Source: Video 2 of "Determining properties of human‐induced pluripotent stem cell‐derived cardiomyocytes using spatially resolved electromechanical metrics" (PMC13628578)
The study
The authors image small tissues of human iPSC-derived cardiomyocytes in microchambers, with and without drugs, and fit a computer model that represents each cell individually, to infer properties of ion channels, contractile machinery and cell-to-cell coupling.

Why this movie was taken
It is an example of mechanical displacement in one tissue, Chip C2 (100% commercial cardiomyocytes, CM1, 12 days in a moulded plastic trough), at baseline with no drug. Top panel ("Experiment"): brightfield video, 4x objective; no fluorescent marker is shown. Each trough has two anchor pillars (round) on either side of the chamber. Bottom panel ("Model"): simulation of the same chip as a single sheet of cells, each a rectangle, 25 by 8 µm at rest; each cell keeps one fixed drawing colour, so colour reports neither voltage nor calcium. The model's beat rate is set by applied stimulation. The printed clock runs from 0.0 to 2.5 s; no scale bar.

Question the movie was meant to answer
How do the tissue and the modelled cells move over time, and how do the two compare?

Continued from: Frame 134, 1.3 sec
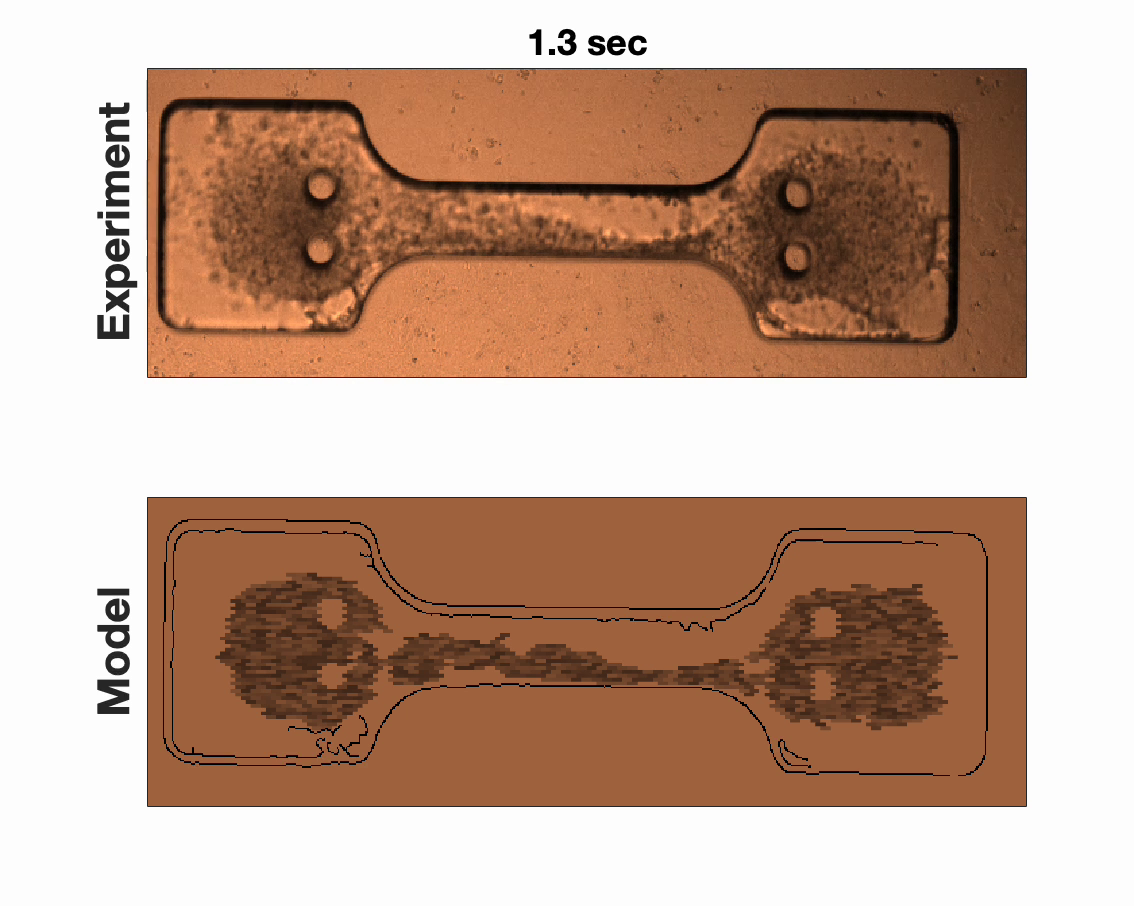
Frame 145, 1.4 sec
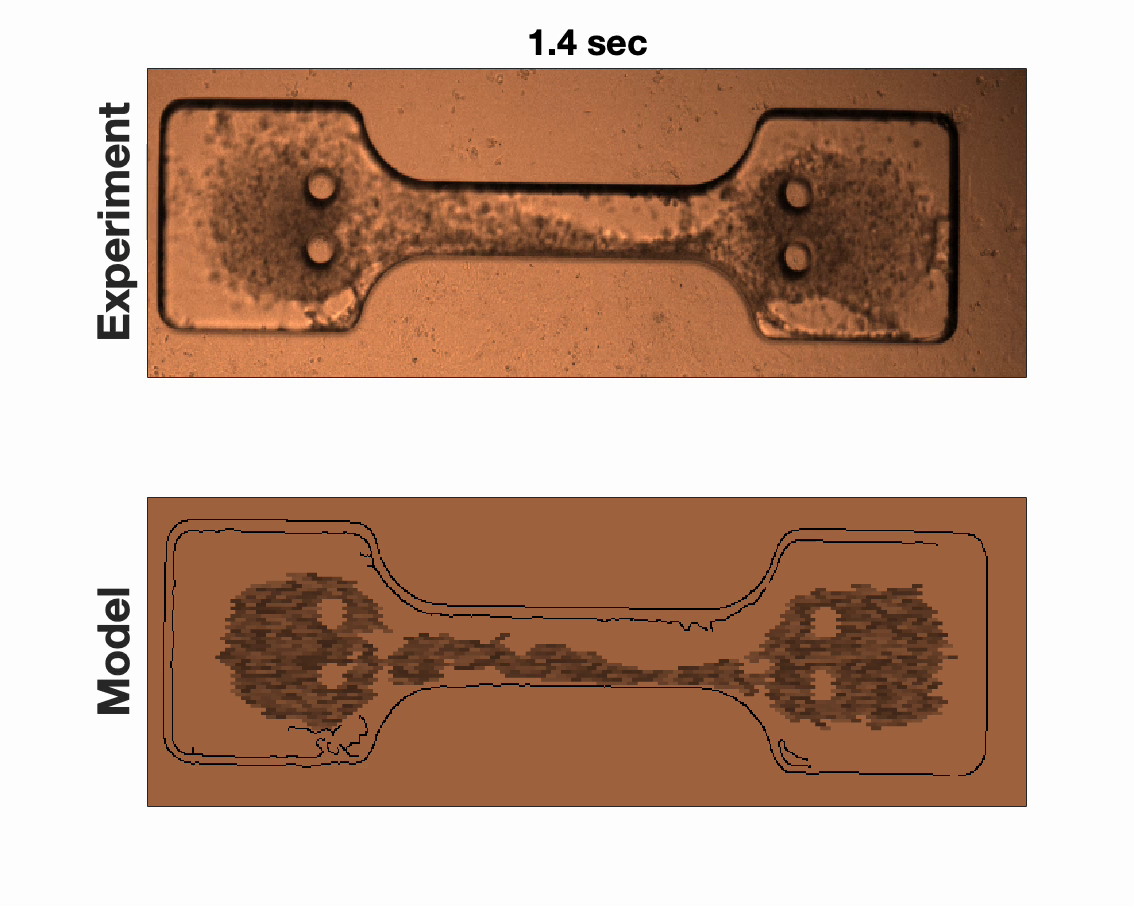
The heart muscle cells are still at rest at 1.4 s. The outer rims of both masses, the cells beside the pillars and the edges of the cell-poor gaps hold their resting positions right to the end of the interval, and the small brightness changes are flicker rather than bunching of cells.

More than 1.3 s have passed since the first beat began, so the spontaneous rate is below about 46 beats per minute. If the cells are self-paced, their slow diastolic depolarisation has probably still not reached threshold. If it has, the delay between the action potential and calcium-driven shortening has not yet elapsed.

The model's cells are also motionless, so neither system has started a second beat.

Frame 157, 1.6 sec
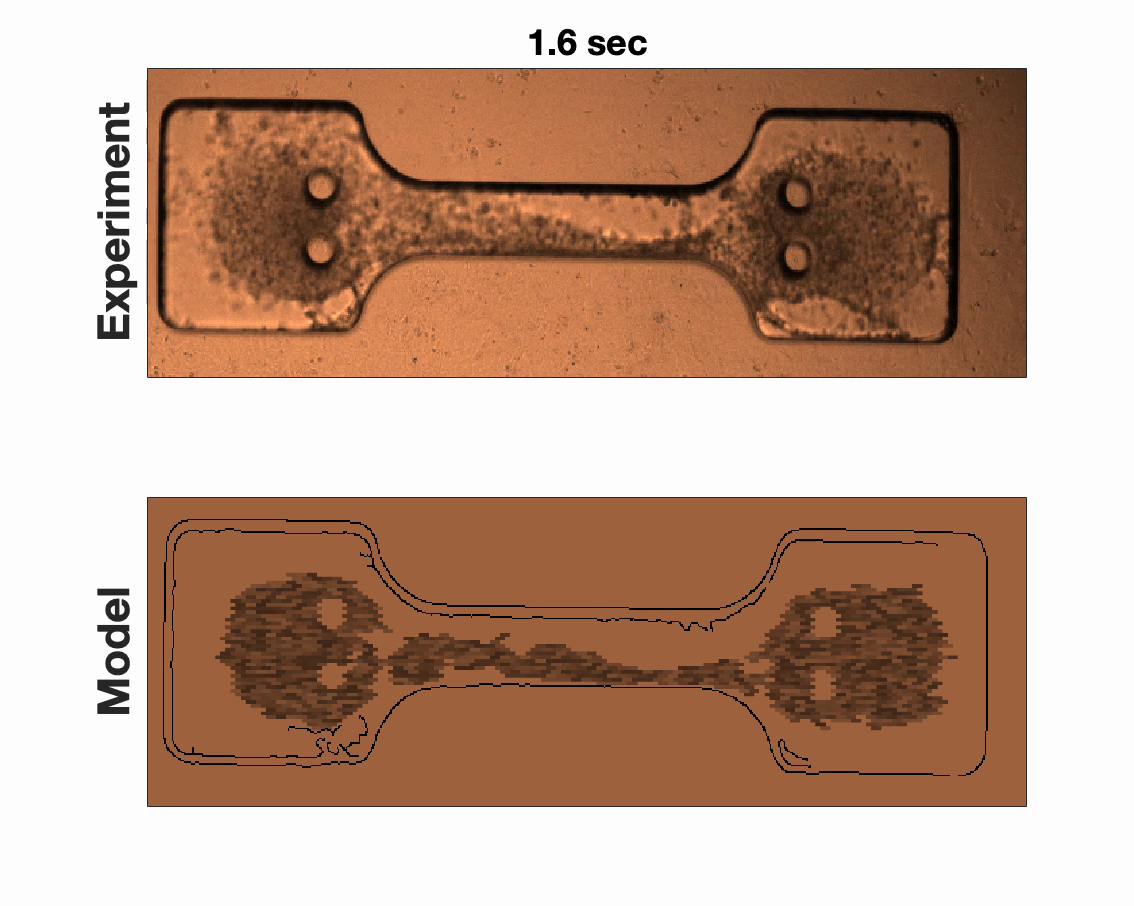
The heart muscle cells begin their second contraction at about 1.54 s, after resting through most of this interval. By the last frame the near outer rim is moving inward toward the pillars, the far mass is shifting in and across the chamber, and the edges of the gaps are starting to deform, as at the first onset. Both ends again start within about 0.02 s of each other. That repeat makes shared electrical activation more likely than two unrelated rhythms, although the order cannot be resolved and mechanical pulling could add to it.

The two onsets are about 1.41 s apart, or roughly 43 beats per minute, but a single interval cannot show whether the rhythm is regular. The membrane has probably just reached threshold, so calcium entry and release have begun to engage myosin.

The model's cells have not moved yet. On the first beat they started with the tissue, so their imposed cycle is longer than the tissue's.

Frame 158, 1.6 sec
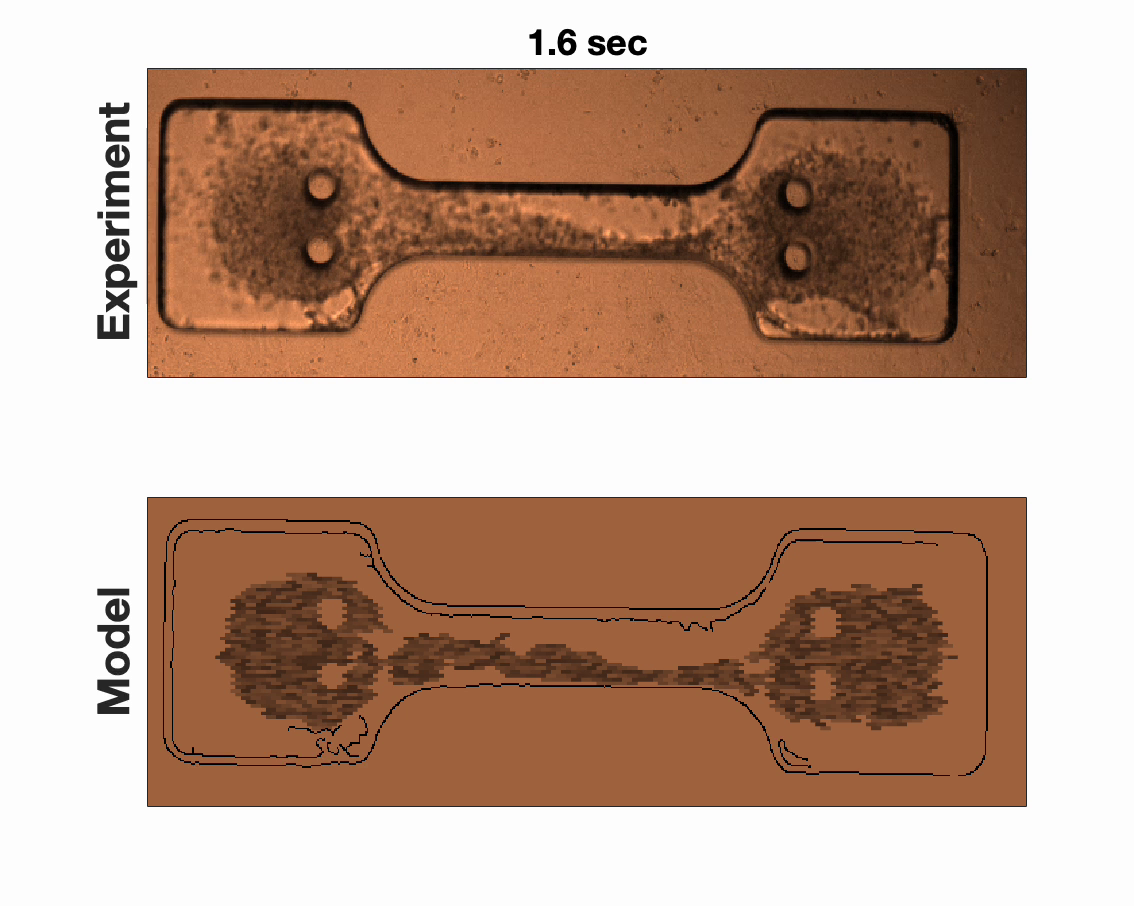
The heart muscle cells are in the fast early phase of the second contraction, though this step of one frame is too short for much travel. The outer rims continue slightly inward in the same direction as just before. The overall brightness also changes, but that is flicker rather than cells bunching.

Calcium has probably risen steeply and myosin heads are attaching faster than they detach, so force is building rather than fading.

The model's cells remain at rest, so the tissue leads on this beat.

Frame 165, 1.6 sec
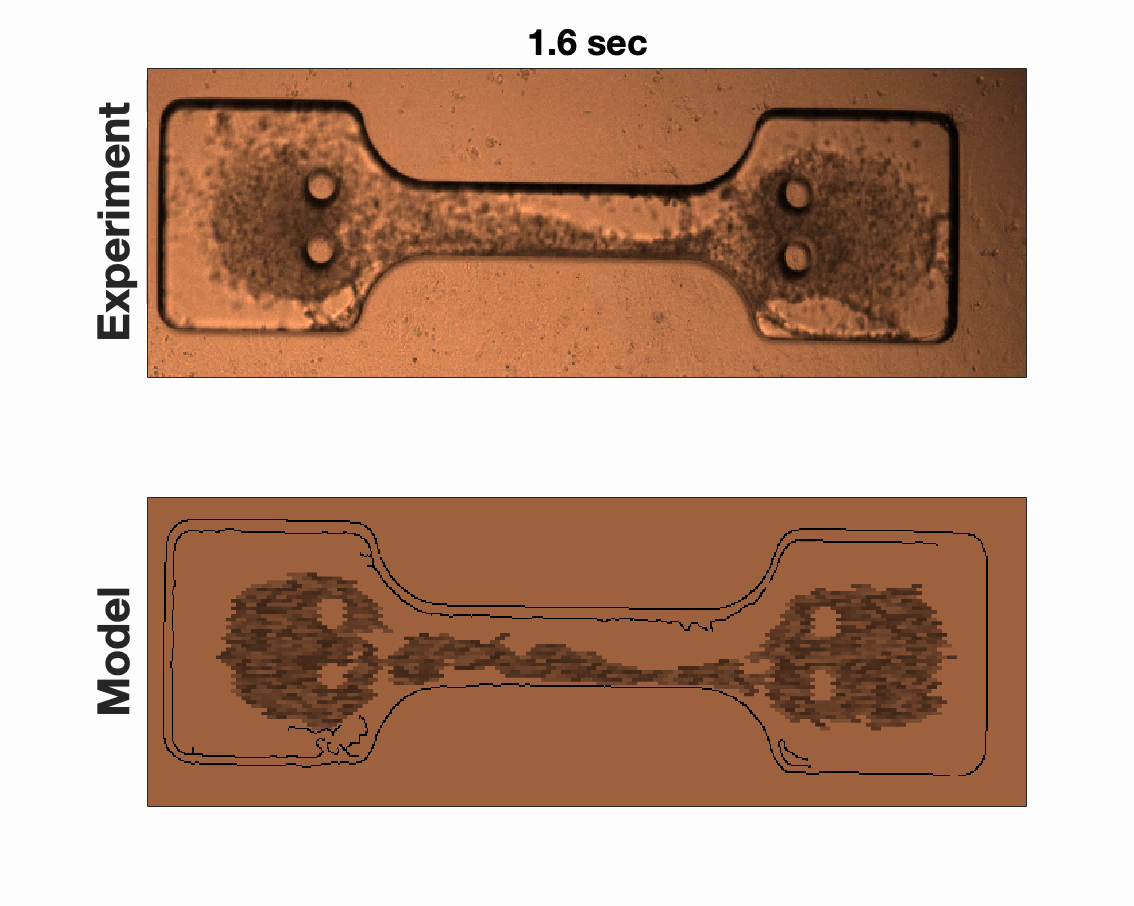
The heart muscle cells complete most of the rapid shortening of the second beat in this step of 0.07 s. Both outer rims reach about the same inward position as in the first contraction, the near part of the bridge is drawn toward its mass, and the far mass moves across the chamber away from its large cell-poor gap. The near mass darkens slightly as cells bunch, while the pillars stay put. The close match to the first beat suggests that calcium release and cell attachments act reproducibly.

The rise from first motion to near-full shortening takes about 0.1 s, as before, which fits a quick calcium release recruiting myosin almost together across the tissue.

The model's cells begin their second contraction at about 1.61 s and reach only about a quarter of their peak displacement by the end. They started together with the tissue on the first beat but now lag by roughly 0.07 s. The imposed cycle is therefore slightly longer than the tissue's, which says nothing about pacemaking.

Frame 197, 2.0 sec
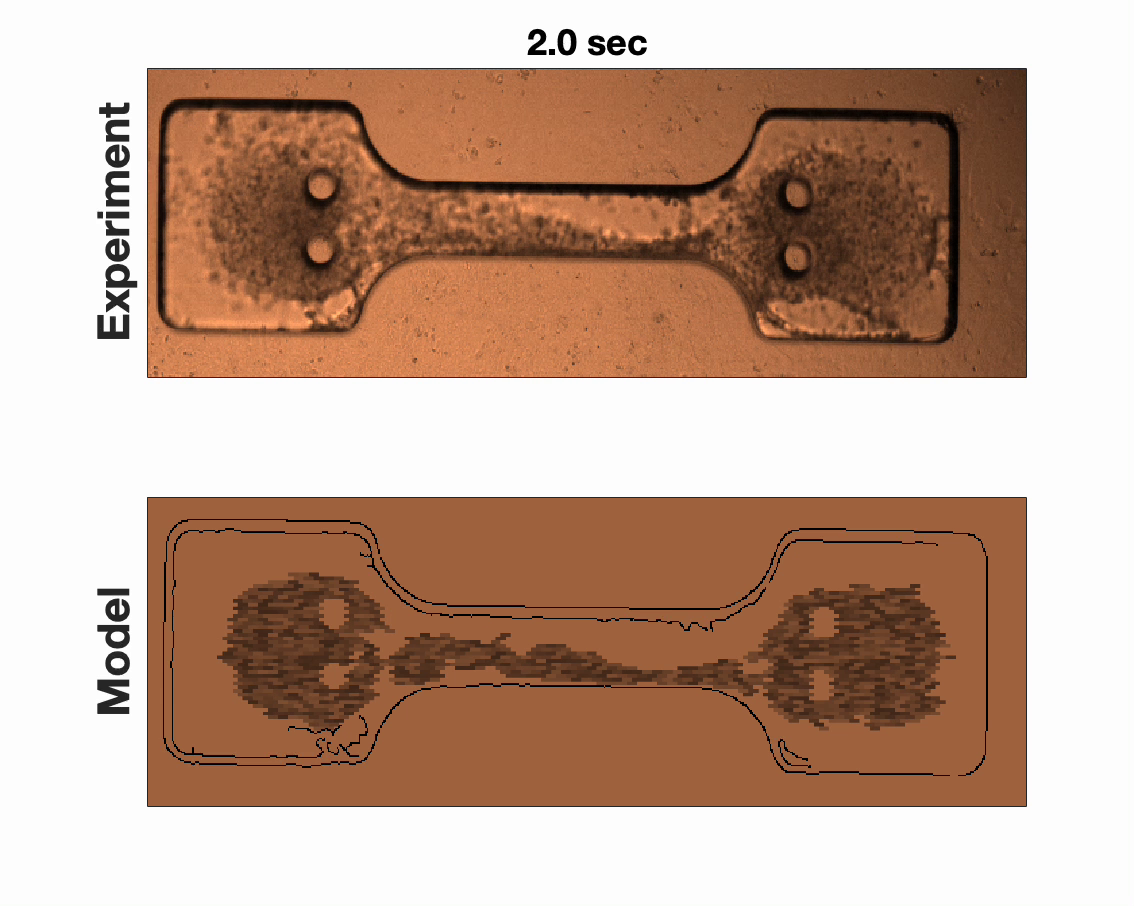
The heart muscle cells hold the second contraction until about 1.9 s and then begin to relax, region by region as in the first beat. The near outer rim eases back, crosses its resting position near 1.8 s and is carried outward, furthest at about 1.92 s. The far rim again overshoots less. Bridge-side cells of both masses move toward the bridge as it shortens slightly, and the near mass loses its darkening. By 2.0 s these displacements are about half recovered.

Because the same sequence occurs twice, the outward overshoot is a feature of this tissue rather than a chance disturbance. The cores of the masses probably let go earlier than the bridge and rims and are briefly stretched by them. Regional differences in calcium decay or cell alignment could cause this, but neither is visible.

The model's cells peak at about 1.87 s and still hold most of their inward displacement at 2.0 s. They again move only along the chamber, without overshoot, and now trail the tissue by about 0.1 s.

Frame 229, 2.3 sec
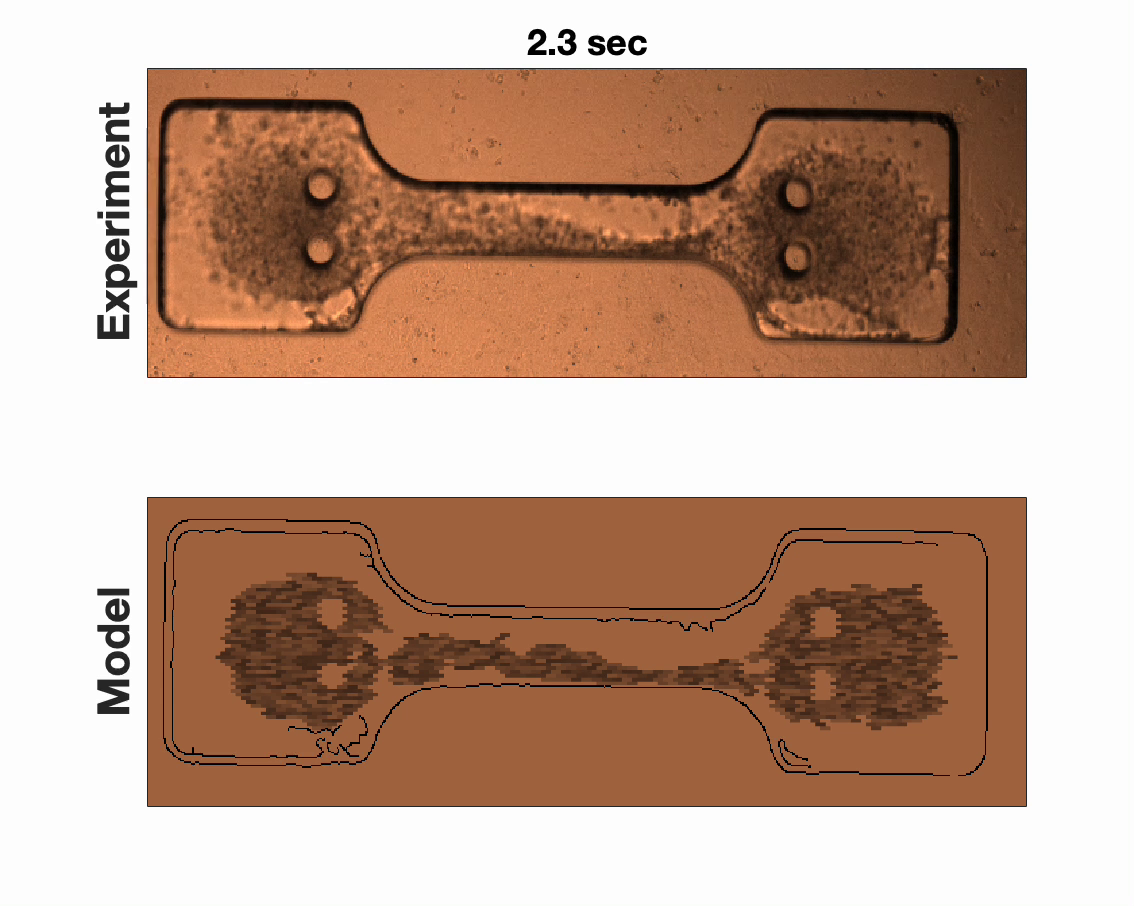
The heart muscle cells complete relaxation from the second beat and then rest. The near outer rim returns inward from its overshoot, the bridge-side cells ease away from the bridge, and most of the recovery is finished by about 2.05 s, with only a slow remainder after that. The pillars stay put, and the cells again settle close to their starting positions. Two full cycles without visible drift suggest that attachments stretch and spring back rather than rearrange.

Calcium has probably been cleared and most myosin detached, leaving elastic contacts and matrix to set the resting shape.

The model's cells start this interval still strongly drawn in and ease outward at both ends, keeping only a trace of displacement by 2.3 s. Their recoil comes about 0.1 s after the tissue's, partly because their second beat began later, and its tail is longer. The large return shows that their contraction was a full one, several times the tissue's axial travel.

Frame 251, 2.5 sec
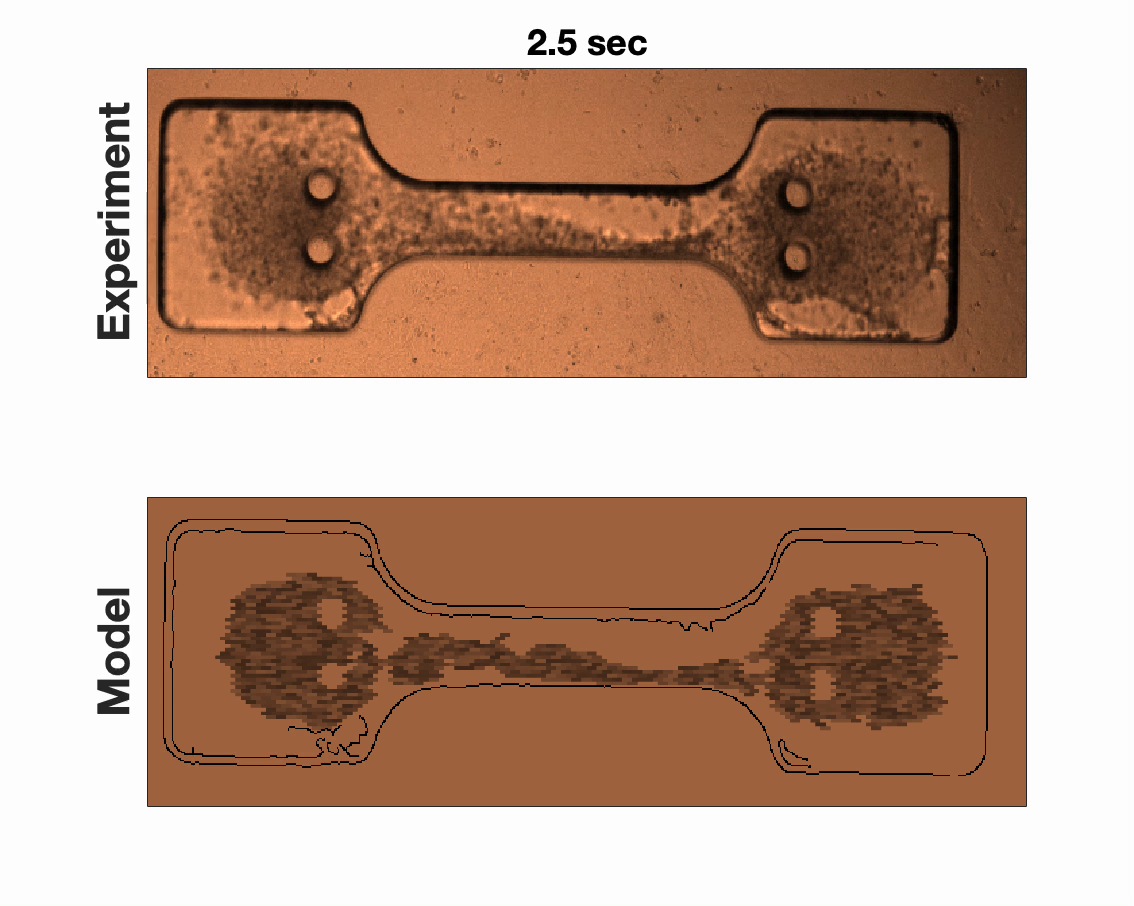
The heart muscle cells rest through the whole interval, and no further contraction begins before the recording ends at 2.5 s. Both outer rims, the bridge and the gap edges keep their relaxed positions to the last frame; a late brightness change is flicker. This quiet fits a cycle near 1.4 s, which leaves the next beat beyond the end of the movie. The cells are probably in slow diastolic depolarisation, invisible in brightfield.

The model's cells lose their last trace of displacement and are then still. Over two beats, tissue and model share inward shortening at both ends and a return to rest. The model moves several times farther along the chamber, returns without the tissue's outward overshoot, and follows a slightly longer imposed cycle.

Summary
Cardiomyocytes in two dense masses, each held at a pillar pair and joined by a thin bridge, contract twice in 2.5 s. Shortening starts at about 0.13 and 1.54 s, giving a cycle near 1.4 s (roughly 43 beats per minute), though one interval cannot show regularity. Each beat rises in about 0.1 s, is held until about 0.4 s after onset, and has almost recovered by about half a second.

Motion within a beat is not a simple squeeze and release. The outer rims first draw inward toward the pillars. Later the near rim, and more weakly the far rim, is carried outward past rest while bridge-side cells move toward the bridge. The masses' cores probably relax first and are stretched by neighbours still shortened. Calcium-driven myosin probably powers the shortening; calcium removal and stretched contacts and matrix probably return the cells, without visible slippage.

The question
The movie answers this in part. Tissue and model both move inward at each end and return to rest, and their first beats start together. They differ in four ways. First, the model's outer cells travel about 5 to 6 µm inward, against roughly 1.5 µm for the tissue's rims, taking the drawn cell width as 8 µm. Second, model motion is almost purely along the chamber, and cells shift past the pillar holes; tissue also moves across the chamber and hardly moves between its pillars. Third, the model comes in and goes back once, with a longer tail and no outward overshoot. Fourth, its second beat starts about 0.07 s late, because its cycle is near 1.49 s. Stimulation sets that rate, so the lag does not test pacemaking. The match is best for direction and overall beat duration, and weakest for amplitude and local pattern.

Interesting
1. Late in both beats the masses lengthen along the chamber while the bridge shortens slightly. Regions may relax at different times, although a viscous rebound or motion out of focus could contribute. Confidence: high for the pattern, low for the cause. Test: map calcium alongside displacement, then cut the bridge and see whether the outward overshoot disappears.

2. Both ends start moving within about 0.02 s in each beat, and the bridge starts no earlier. In the companion movie of another tissue, the modelled depolarisation takes roughly 0.1 s to cross from end to end. Excitation here may start centrally or travel faster, or mechanical pulling may hide the order. Confidence: moderate for the timing, low for the cause. Test: high-speed voltage mapping, then gap-junction block.

3. Tissue between the pillars stays nearly fixed, whereas model cells there slide about 4 µm. Similar micro-tissues adhere strongly beneath their end masses (PMC10932571), so weak anchoring in the model could explain part of its larger travel; cell stiffness or contractile strength could too. Confidence: moderate. Test: add adhesion beneath the model's masses and refit the displacement maps, or measure local traction in the tissue.

